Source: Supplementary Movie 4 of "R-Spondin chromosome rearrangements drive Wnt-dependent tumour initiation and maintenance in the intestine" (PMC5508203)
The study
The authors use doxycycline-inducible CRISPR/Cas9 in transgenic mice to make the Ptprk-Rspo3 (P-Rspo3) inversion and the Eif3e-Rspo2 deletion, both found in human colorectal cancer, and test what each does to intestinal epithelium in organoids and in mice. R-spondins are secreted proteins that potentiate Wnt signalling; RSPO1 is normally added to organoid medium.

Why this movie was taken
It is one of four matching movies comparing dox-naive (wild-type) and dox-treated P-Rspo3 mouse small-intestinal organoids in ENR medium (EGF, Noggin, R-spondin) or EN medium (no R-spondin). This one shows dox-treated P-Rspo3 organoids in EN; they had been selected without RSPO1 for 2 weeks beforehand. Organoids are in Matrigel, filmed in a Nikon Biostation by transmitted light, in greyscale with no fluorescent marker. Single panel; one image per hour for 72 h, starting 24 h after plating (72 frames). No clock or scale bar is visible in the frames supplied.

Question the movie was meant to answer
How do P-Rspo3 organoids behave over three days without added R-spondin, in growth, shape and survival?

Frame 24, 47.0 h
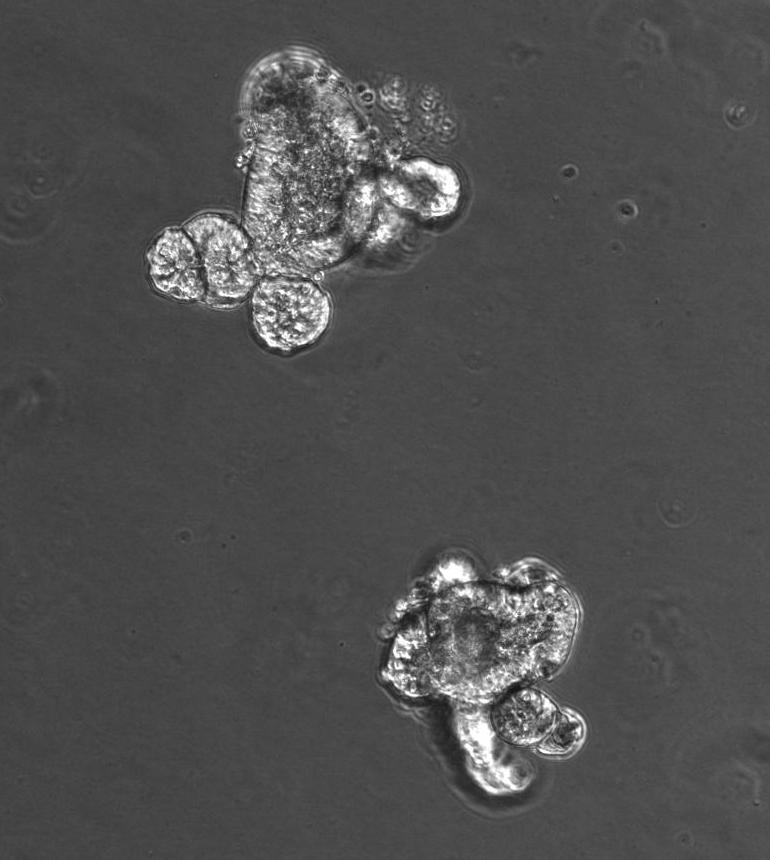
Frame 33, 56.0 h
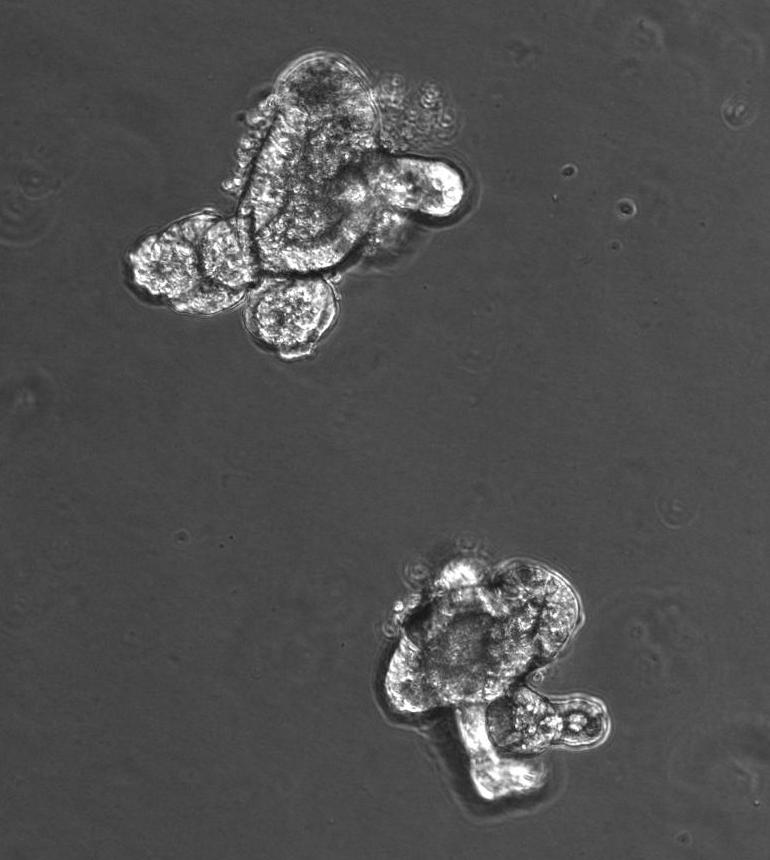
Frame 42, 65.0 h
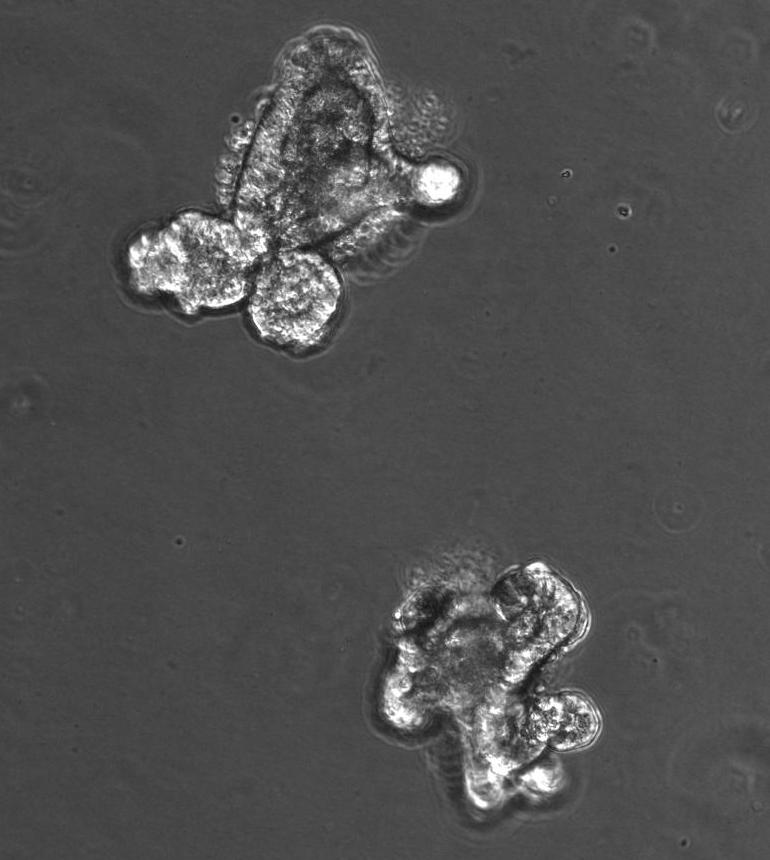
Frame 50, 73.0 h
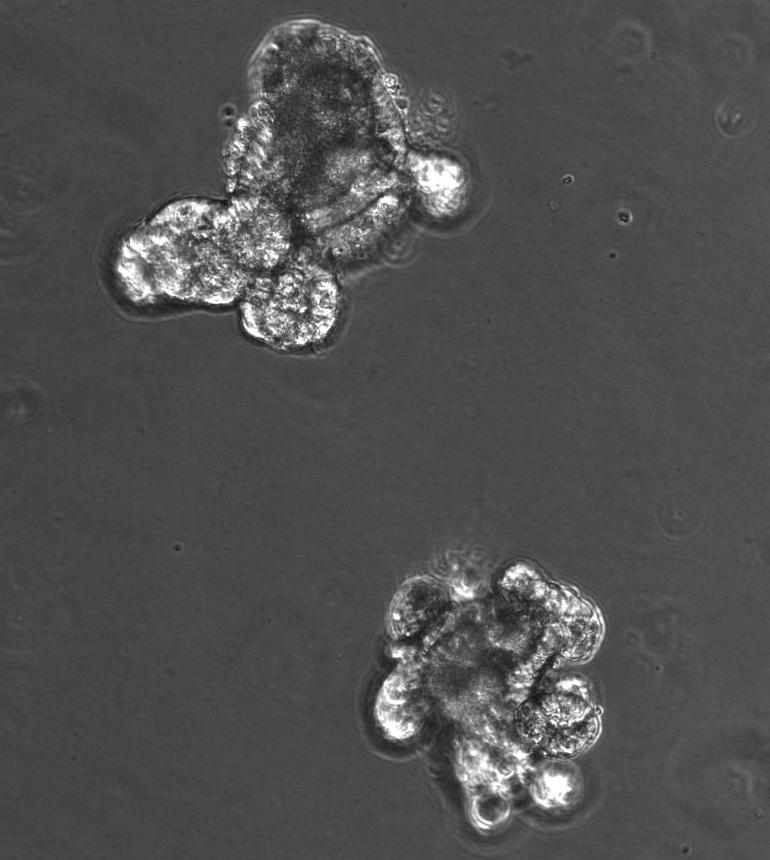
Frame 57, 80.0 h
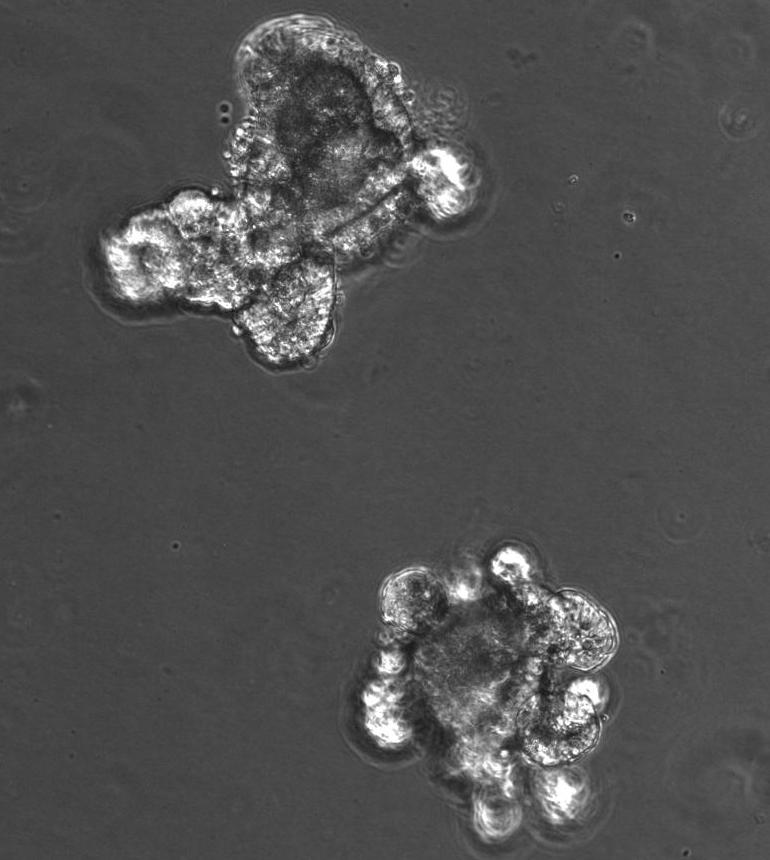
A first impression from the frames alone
Rounded cells persist in a single-file layer outside the basal line of the villus-like body. Seen: a few rounded bodies sit on one flank at about 44 h. They form a beaded row outside a sharp basal line by 56 h and are still there at 95 h. Similar bodies line the opposite flank by about 70-76 h and lie near the far end by 88 h. The well-formed crypts carry few, apart from a small cluster on the round lower bud at about 48-54 h. Established: intestinal epithelium normally sheds cells into the lumen, and loss of normal APC function has been linked to basal extrusion. Inference: the layer is confined to the body, ordered, and lasts more than 40 h, which fits repeated basal exit of differentiated cells, or living cells held under the epithelium, better than plating debris. It is unexplained why cells should leave basally while the rest of the wall stays cohesive. The background and a survival-only reading do not predict it.

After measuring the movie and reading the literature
Gut organoids gather rounded cells outside their wall
In all five filmed mini-guts, rounded cell-sized bodies collect against the outer (basal) side of the wall and then stay, including in normal controls, and the normal organoid deprived of R-spondin does this over its whole surface as it falls apart.

What cannot be tested comes first. No movie carries a membrane, nuclear, death or laminin marker, and each shows one focal plane per hour, so basal extrusion as a mechanism, cell identity and cell death are inferences.

A small-intestinal organoid encloses a lumen, so worn-out cells are expected to leave inwards. The first reader saw rounded bodies outside the basal line of a P-Rspo3 organoid grown without R-spondin. They are there. On the left flank a cluster at frames 20-24 becomes a row by frames 28-34 and remains at frame 72. The outer layer thickens from 9 to 21 px between frames 20 and 30, covers all rows, then levels off. The opposite flank gains its own row from about frames 43-56; there the measurement failed and only viewing supports it. The wall behind the first row later loses its line and striation, so it is not uniformly cohesive.

The controls decide the interpretation. Bodies lie outside the wall in 5 of 5 organoids in 4 movies, and form a row or ring in 3 of 5. In P-Rspo3 with R-spondin, one flank measures 0-5 px2 of bright material in 9 of 9 frames sampled from 42 to 52, then 45 at frame 53 and 329 at frame 70. In wild type with R-spondin, about 3-5 bodies appear from frame 28 and stay about 44 h. In wild type without R-spondin, a full ring forms outside a dark inner line by frame 20, then the organoid becomes a ball of loose cells, its projected area rising from 12,002 to 28,551 px2. So the phenomenon is not specific to the rearrangement or the medium. A difference in rate is untested, with one organoid per control, and the wild-type organoid with R-spondin had the fewest bodies.

My best reading (about 60%) is local loss of epithelial cells through the outer face. Leak or breakdown of the wall is the main rival (about 25%), and the movies separate the two poorly. Debris and projection are less likely, because bodies arrive on two flanks first seen clean. High Wnt as the cause is disfavoured: loss is most extensive in wild type without R-spondin, where the paper finds Wnt targets near zero.

The paper shows stained particles round collapsed wild-type organoids, but neither the passages read nor the supplementary legends discuss outward exit. The nearest outside paper opened reports BRAF V600E organoid disintegration. What remains is a modest, mostly generic observation.

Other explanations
1. Local breakdown or leak of the wall, releasing dying or luminal cells, rather than single-cell exit: about 25%. For: WT EN makes the same ring within about 4 h while collapsing; the left wall later degrades. Against: while the left row builds (f24-42) the basal line is continuous in this plane.
2. Plating debris swept to the wall: about 5%. For: a debris patch lies beside the right flank from the start. Against: the patch stays separate, the left flank has none, and the P-Rspo3 ENR flank measured 0-5 px2 before bodies came.
3. Basal bulges or projection of a curved wall: about 5%. For: some bodies begin as bulges. Against: a dark line separates row from wall over many frames; bodies stand two deep in places.
4. P-Rspo3, high Wnt or APC-like misdirected extrusion as the cause: about 3%. Against: present in WT ENR, and most extensive in WT EN, where the paper measures near-zero Wnt targets (Supplementary Fig. 6). A modest quantitative effect is not excluded.
5. Living cells held beneath the epithelium: about 2%. No division or spreading seen, but no test of life exists.

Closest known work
PMC5508203 (source, opened: passages, Fig. 3, Fig. 6, Supplementary Figs 6 and 7): same cultures; shows WT collapse in EN. Left as new: the collapse starts with a ring of bodies outside the wall, and smaller versions occur in organoids that survive.
PMC7498370 (opened by passages), nearest outside paper: BRAF V600E mouse organoids expand then disintegrate and die, with videos. Same: organoid breakdown. Differs: oncogene-driven; no persistent outer row in the passages read.
PMC12247696 (opened by passages): APC truncation impairs apical extrusion of apoptotic cells in organoid monolayers. Same: altered exit of dying intestinal cells. Differs: laser injury, retention, monolayer.
PMC5814218 (opened by passages): crypts fail to form enteroids in EN; no cell-exit description.
PMC9079111 (abstract only): extruded dead cells measured inside the organoid lumen.
The APC basal-extrusion paper is recalled from memory; a title search did not find it.

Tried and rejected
Phase-correlation drift: offsets disagreed by tens of px between regions, rejected. Seam measure on the opposite flank: counted debris and halo, rejected. Automatic counting of bodies: not attempted, focus merges and splits them. Specificity to P-Rspo3 or EN: rejected on the three controls. Rates between conditions: not compared, one organoid per control. Nine searches found no description of a lasting outer row in healthy intestinal organoids; the index covers titles and abstracts, so this is weak evidence of absence.

